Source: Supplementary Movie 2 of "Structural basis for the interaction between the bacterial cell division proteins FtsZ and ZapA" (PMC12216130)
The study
The authors use cryo-electron microscopy and high-speed atomic force microscopy (HS-AFM) on purified Klebsiella pneumoniae proteins to study how FtsZ, a tubulin homolog that polymerizes into protofilaments, and the FtsZ-associated protein ZapA work together.

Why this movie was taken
It belongs to a mutagenesis test of the FtsZ N-terminal tail. The FtsZ here is the F2A mutant (phenylalanine 2 replaced by alanine); a companion movie uses wild-type FtsZ. FtsZ protofilaments were adsorbed onto mica, and ZapA was added to the observation solution (27 μM ZapA, 1 mM GMPCPP, room temperature). There are no cells and no fluorescent labels: a vibrating tip scans the surface, and the colour scale shows height (dark is low, bright is high). Single panel, 1 frame per second, played at ×5, printed clock 0 to 32 s. Scale bar 100 nm. Black bands at the image edges lie outside the scanned area, probably from drift correction (not stated).

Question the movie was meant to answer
With ZapA in solution, what is seen on and between the FtsZ-F2A protofilaments, and does it change over time?

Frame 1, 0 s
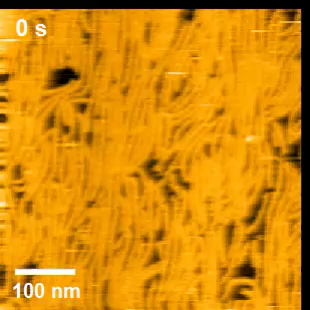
FtsZ, the tubulin homolog that builds the bacterial division ring, binds GTP and stacks head to tail into protofilaments one subunit wide. Hydrolysis normally makes these filaments turn over; GMPCPP, a slowly hydrolysed analogue, should keep them assembled here. In other work ZapA forms a dumbbell-shaped tetramer whose two heads bind FtsZ and so bridge neighbouring filaments into a coherent Z-ring. This mutant FtsZ has lost the bulky aromatic side chain of phenylalanine 2 in its flexible N-terminal tail. In E. coli the same change leaves polymerization intact but weakens ZapA binding and bundling [PMC12754632], so ZapA should dock less often or leave sooner.

At the start the FtsZ-F2A is clearly polymerized: protofilaments carpet the mica, mostly running side by side, bending and fanning out around holes where the layer is missing and the tip drops to lower ground, probably bare mica. In the companion wild-type movie, bound ZapA shows as several compact high spots sitting on the filaments, not as a ladder, so such spots are the thing to look for. Here only one stands out, toward the right margin, about 10 nm wide; the remaining bright marks are streaks along the scan lines, which could be briefly touched molecules or tip noise. Height alone cannot identify the protein in that spot, and one frame cannot exclude brief binding.

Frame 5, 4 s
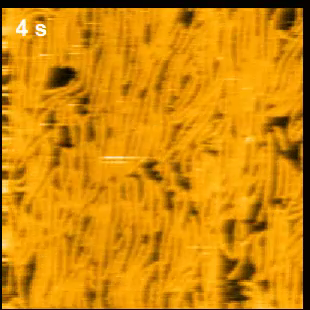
The FtsZ-F2A layer loosens at its edges while the rest holds together. In the damaged patch near the lower right, arched filaments below the triangular hole are lost over about 3 s and the gap beside the hole widens, leaving a thin oblique strand between two openings. Holes at the upper right corner and right margin also enlarge. Filaments bordering a hole lack neighbours on one side, so they can probably bend, break or detach more easily; slow subunit loss and pushing by the tip are both possible, and the movie cannot separate them. The curved filaments under the large upper-left hole stay, so this is local remodelling, not general disassembly.

No ordered ZapA layer or cross-bridges build up. The compact high spot stays put across these seconds, so it is a lasting particle of unknown identity, whereas the streaks change place every frame, as expected for brief contacts or tip noise. This fits weak ZapA docking on F2A, without proving its absence.

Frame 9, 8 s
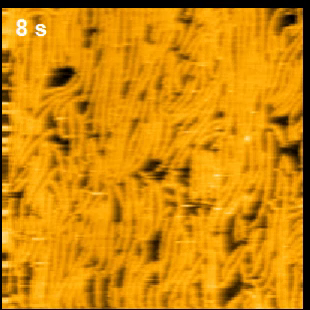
The FtsZ-F2A layer is rearranging in both directions, closing gaps as well as opening them, with openings slightly ahead. In the damaged lower-right patch, curved strands arch across the openings at 5 s and cross one another by 6 s; at 8 s filaments occupy much of the patch, leaving an oblique gap. The narrow gap near the lower left and the hole at the top also shrink. Meanwhile the central gap and an elongated one below it become larger or deeper, and filaments part beneath the large upper-left hole, where a gap reaches its widest at 6 s and stays open.

Filaments held loosely on mica could bend or slide sideways into free space, opening gaps behind them; subunit addition, end-to-end joining and tip pushing are also possible. The large upper-left hole itself persists, so mobility is uneven.

Still no new compact high spots settle on the filaments, and no cross-bridges or raised coat of ZapA appear. The one compact particle is missing from the scan at 7 s and is back in the same place at 8 s, so it was either briefly displaced or simply not traced; the other bright marks are short-lived. Loosely associated filaments fit weak ZapA crosslinking, but mobility alone does not demonstrate it.

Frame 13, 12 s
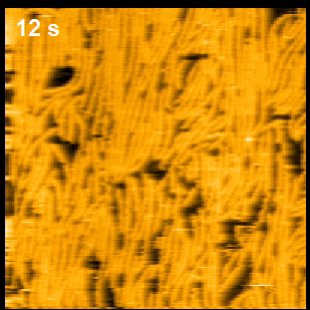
The FtsZ-F2A layer opens further as its filaments shift and bend, mostly along free edges: the low-lying area between filaments reaches about 10% of the layer at 12 s, against about 5% at the start, with the lower half loosening most. The lowest oblique gap in the damaged patch lengthens at 12 s, and a new gap in the upper middle lasts from 11 s. In the upper right corner, filaments that bordered the hole now curve beneath it in nested arcs, and at the right margin a strand bends across the upper gap, reducing it to a slit while the gap below lengthens. Filaments still cover most of the surface, so this is spreading of flexible, weakly tethered filaments rather than wholesale disassembly; some subunit loss, tip damage or a sharper tip could add to it. In the damaged patch, a thin strand between two openings is disrupted at 9 s, is visible again at 10 to 11 s, and is interrupted at 12 s, so strands there probably move or break within about a second.

ZapA still adds no lasting high spots or recognisable bridges. The faint parallel lines at 10 to 11 s cross the whole field regardless of filament direction, so they are probably scanner vibration, not crosslinks. The compact particle dims at 10 s but stays in place.

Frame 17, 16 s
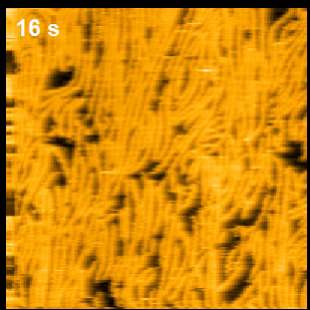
The FtsZ-F2A layer is healing some gaps while opening others nearby, which suggests that filaments are shifting on the mica rather than steadily being lost; the loosening of the first 12 s does not continue. The upper-middle gap that opened at 11 s shrinks from 13 s and is nearly filled by 16 s, so any damage there was reversible. In the lower-right patch, the channel joining two openings fills step by step from 13 s, and by 15 to 16 s filaments separate the openings; a thin strand crosses the central gap from 15 s. Meanwhile the right-margin slit closes as the hole below it broadens, and the lower-left gap shrinks as the one beneath widens. Sideways sliding probably explains these paired changes, though subunit exchange, rejoining and tip pushing remain possible.

ZapA still builds no lasting ladder and adds no new compact high spots. Short stripes right of centre at 16 s lie within a fan of curved filaments and are probably filament segments, although brief bridges cannot be excluded. The compact particle flickers in height but stays in place.

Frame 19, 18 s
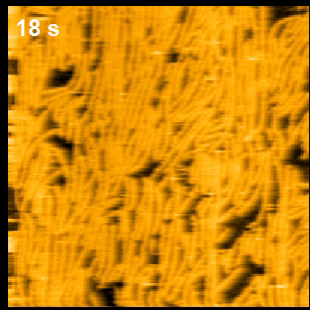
The strand separating the two openings in the lower-right patch gives way within a second: by 17 s they form one oblique gap, which persists at 18 s. Below it, filaments regroup into a straight oblique strand as the next opening extends at its upper end. A single break or sideways slip of a few unsupported FtsZ-F2A filaments could do this, with the tip possibly helping. To the right, filaments part along their length from 17 s, leaving a slit that widens by 18 s, as expected where neighbours are weakly held together. The upper-right hole expands above smoothly arched filaments, while small gaps left of centre fill in. A gap reappears in the upper middle, so healing there was probably temporary.

Short rungs cross two gaps at 18 s, but they follow the scan lines and were absent at 17 s; flickering strands or tip noise are likelier than ZapA bridges. No lasting ladder forms, and the compact particle stays put.

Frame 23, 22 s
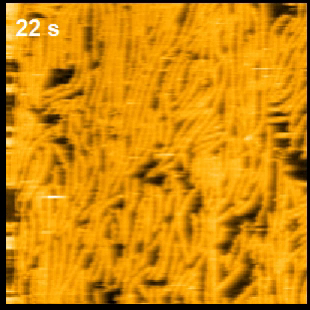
The FtsZ-F2A layer comes apart most visibly at the right margin, where the filaments above the existing hole separate from 20 s and leave a stack of new gaps by 21 to 22 s. Those filaments already bordered free space, so losing lateral support probably let them slip, bend or detach; tip pushing could help. Elsewhere, filaments still redistribute. The upper-middle gap closes again by about 20 s. Below the large upper-left hole, the arched gap lengthens at 20 s, then filaments cross it and split it by 21 s, while a second opening starts just above. A strand divides the central gap at 22 s. The slit beside the lower-right patch is widest at 19 s and then narrows, so parting there is not a runaway unzipping.

Some bars across the right-margin gaps outlast a single scan: the uppermost stays within about 3 nm from 20 to 22 s, while the one below shifts by several nanometres. Lasting position makes tip noise unlikely for the former. Their height is close to that of the filaments they join, so they are probably filament strands left spanning the gaps, although a ZapA bridge cannot be excluded from height alone. No ladder spreads along the filaments, no new compact high spots appear, and the compact particle stays put.

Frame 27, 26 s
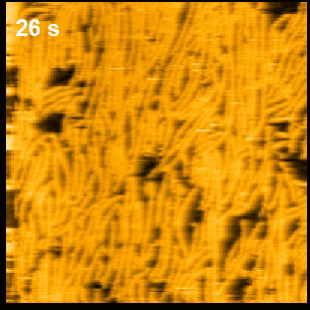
The FtsZ-F2A filaments trade free space between neighbouring gaps, clearest below the large upper-left hole. There, the gap just under it grows from 23 s into a broad triangle, while the next gap down persists to 24 s, narrows at 25 s and is closed by 26 s. The filaments between them probably slid or bent downward as a group, although subunit exchange or tip pushing could contribute. In the lower-right patch, the upper opening lengthens downward as filaments crowd into the one below, and the central strand holds while the opening above it widens.

At the right margin, several of the stacked gaps narrow or close, and the slit beside the lower-right patch is gone by 24 s. The parting I noted at 22 s was therefore largely reversible, although the upper-right corner hole widens.

ZapA still forms no lasting ladder or raised coat. The compact particle is faint at 26 s, as it has been before, so departure is not established.

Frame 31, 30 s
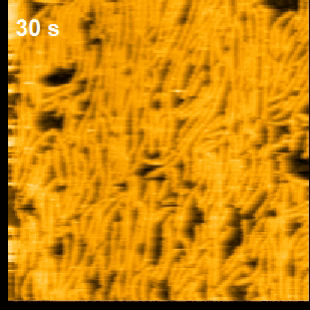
The FtsZ-F2A filaments keep redistributing, now mostly by strands moving into open gaps. In the centre, a strand crosses the opening by 28 s and still divides it into narrow slits at 30 s, so this crossing lasts longer than a single scan. In the lower-right patch, the side arm of the oblique gap lengthens to 28 s, then filaments cut across it from 29 s; by 30 s the gap's lower tail has filled while its middle stays open. Below the large upper-left hole, the triangular gap becomes shallower by 30 s, probably as filaments start to occupy it. To the lower left of the oblique gap, filaments part along their length, turning a small gap into a slit from 28 s. Sideways bending of loosely held filaments explains this best, although subunit exchange and tip pushing remain possible.

ZapA still forms no regular ladder or raised coat. The compact particle no longer stands out from 27 s, just as the filaments around it rearrange; a faint bump appears about 9 nm from its old place at 28 s only. It may have moved with the filaments, left the surface or become poorly resolved.

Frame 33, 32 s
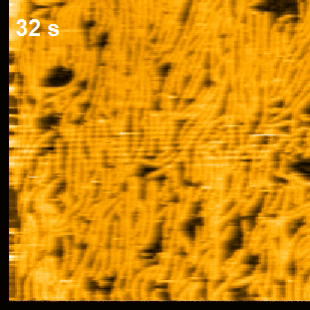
The FtsZ-F2A filaments are still trading free space as the movie ends, with no net tightening or loosening over these last seconds: gaps occupy about 9% of the layer, still more than at the start. By 31 s filaments cover the upper end of the oblique gap in the lower-right patch and the small opening above the central slit. By 32 s the right-margin hole has narrowed and the gap below the large upper-left hole has shrunk. Meanwhile the slit to the lower left of the oblique gap broadens at its foot, and the upper-right hole spreads sideways. Loosely tethered filaments bending into neighbouring gaps remain the likeliest cause, with subunit exchange or tip pushing possible.

The evenly spaced lines across the middle at 32 s ignore filament direction, so they are probably vibration again, not ZapA rungs. ZapA has built no ladder or raised coat in 32 s, and the compact particle is not clearly recovered. The companion wild-type filaments carry several compact high spots that stay for 20 s, so the near absence of such spots here fits phenylalanine 2 helping ZapA to dock. Sparse binding, or binding shorter than a scan, cannot be excluded.

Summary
FtsZ polymerizes into flexible protofilaments, and in other work the ZapA tetramer bridges neighbouring filaments into a coherent array. This movie tests filaments whose N-terminal tail lacks the phenylalanine 2 side chain. From 0 s, FtsZ-F2A already carpets the mica in curved, mostly side-by-side filaments, so the mutation does not block assembly.

The layer loosens, then keeps rearranging. Gaps grow from about 5% of the layer at 0 s to about 10% at 12 s, mostly in the lower half, and then hold at about 8.5 to 10%. Strands at the lower-right patch are lost by 4 s, cross the openings again at 5 to 8 s, and give way between 16 and 17 s into one oblique gap that is partly filled by 32 s. Right-margin filaments part at 20 to 22 s and partly close up by 26 s. Below the large upper-left hole, one gap widens as the next closes (23 to 26 s). Bending or sliding of loosely held filaments probably explains these exchanges; a companion FtsZ movie shows similar drifting, which its authors attribute to diffusion on mica. Subunit turnover, rejoining and tip pushing could contribute, and a change in the tip could exaggerate the early rise in gap area.

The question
With ZapA in solution, the FtsZ-F2A filaments gain no lasting ladder, no raised coat and no accumulating high spots. The 0, 8, 18, 26 and 32 s frames look alike in this respect, while the gaps between filaments keep changing. The wild-type companion movie shows what binding looks like at similar magnification: several compact high spots that hold their places on the filaments for 20 s. Here a single such particle, about 10 nm wide, is present until about 26 s, apart from one scan at 7 s; its identity is unknown. The mutant received more ZapA than that wild-type sample (27 against 13 μM) and more nucleotide, so the difference is not explained by less ZapA in solution. Bars across right-margin gaps last several scans near filament height and are probably filament strands, whereas the lines at 10 to 11 s and 32 s ignore filament direction and are probably vibration.

The movie therefore shows no stable ZapA decoration, in line with the authors' own caption, which reports no ZapA binding here. With E. coli evidence that F2A weakens ZapA binding and bundling without stopping polymerization [PMC12754632], this supports a role for phenylalanine 2 in docking. Complete loss is not proven: in a reconstituted membrane system single ZapA molecules stayed about 1 s [PMC6917738], close to the scan time here, so brief visits could be missed.

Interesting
First, the upper-left hole persists for 32 s with little change in area while nearby gaps open and close. Its bordering filaments may be better anchored, or something there may resist adsorption. The persistence is clear, the cause is a guess; repeating on fresh mica or a lipid bilayer would test it.

Second, gaps often close as neighbours open. Below the upper-left hole, the upper gap nearly doubles between 22 and 26 s as the lower one almost vanishes, and their combined area ends close to where it began. This suggests groups of filaments moving together without stable ZapA bridges. I am fairly confident in the motion and less so in the mechanism. Varying tip force, omitting ZapA, and washing out free FtsZ would separate tip pushing, ZapA effects and subunit exchange.

Third, filaments form smooth arcs beside holes, clearly at the upper right at 18 s. They could reflect intrinsic FtsZ curvature or bending imposed by neighbours and the tip. The arcs are clear, their origin is not; measuring the curvature of isolated filaments at low density and different scan angles would help.

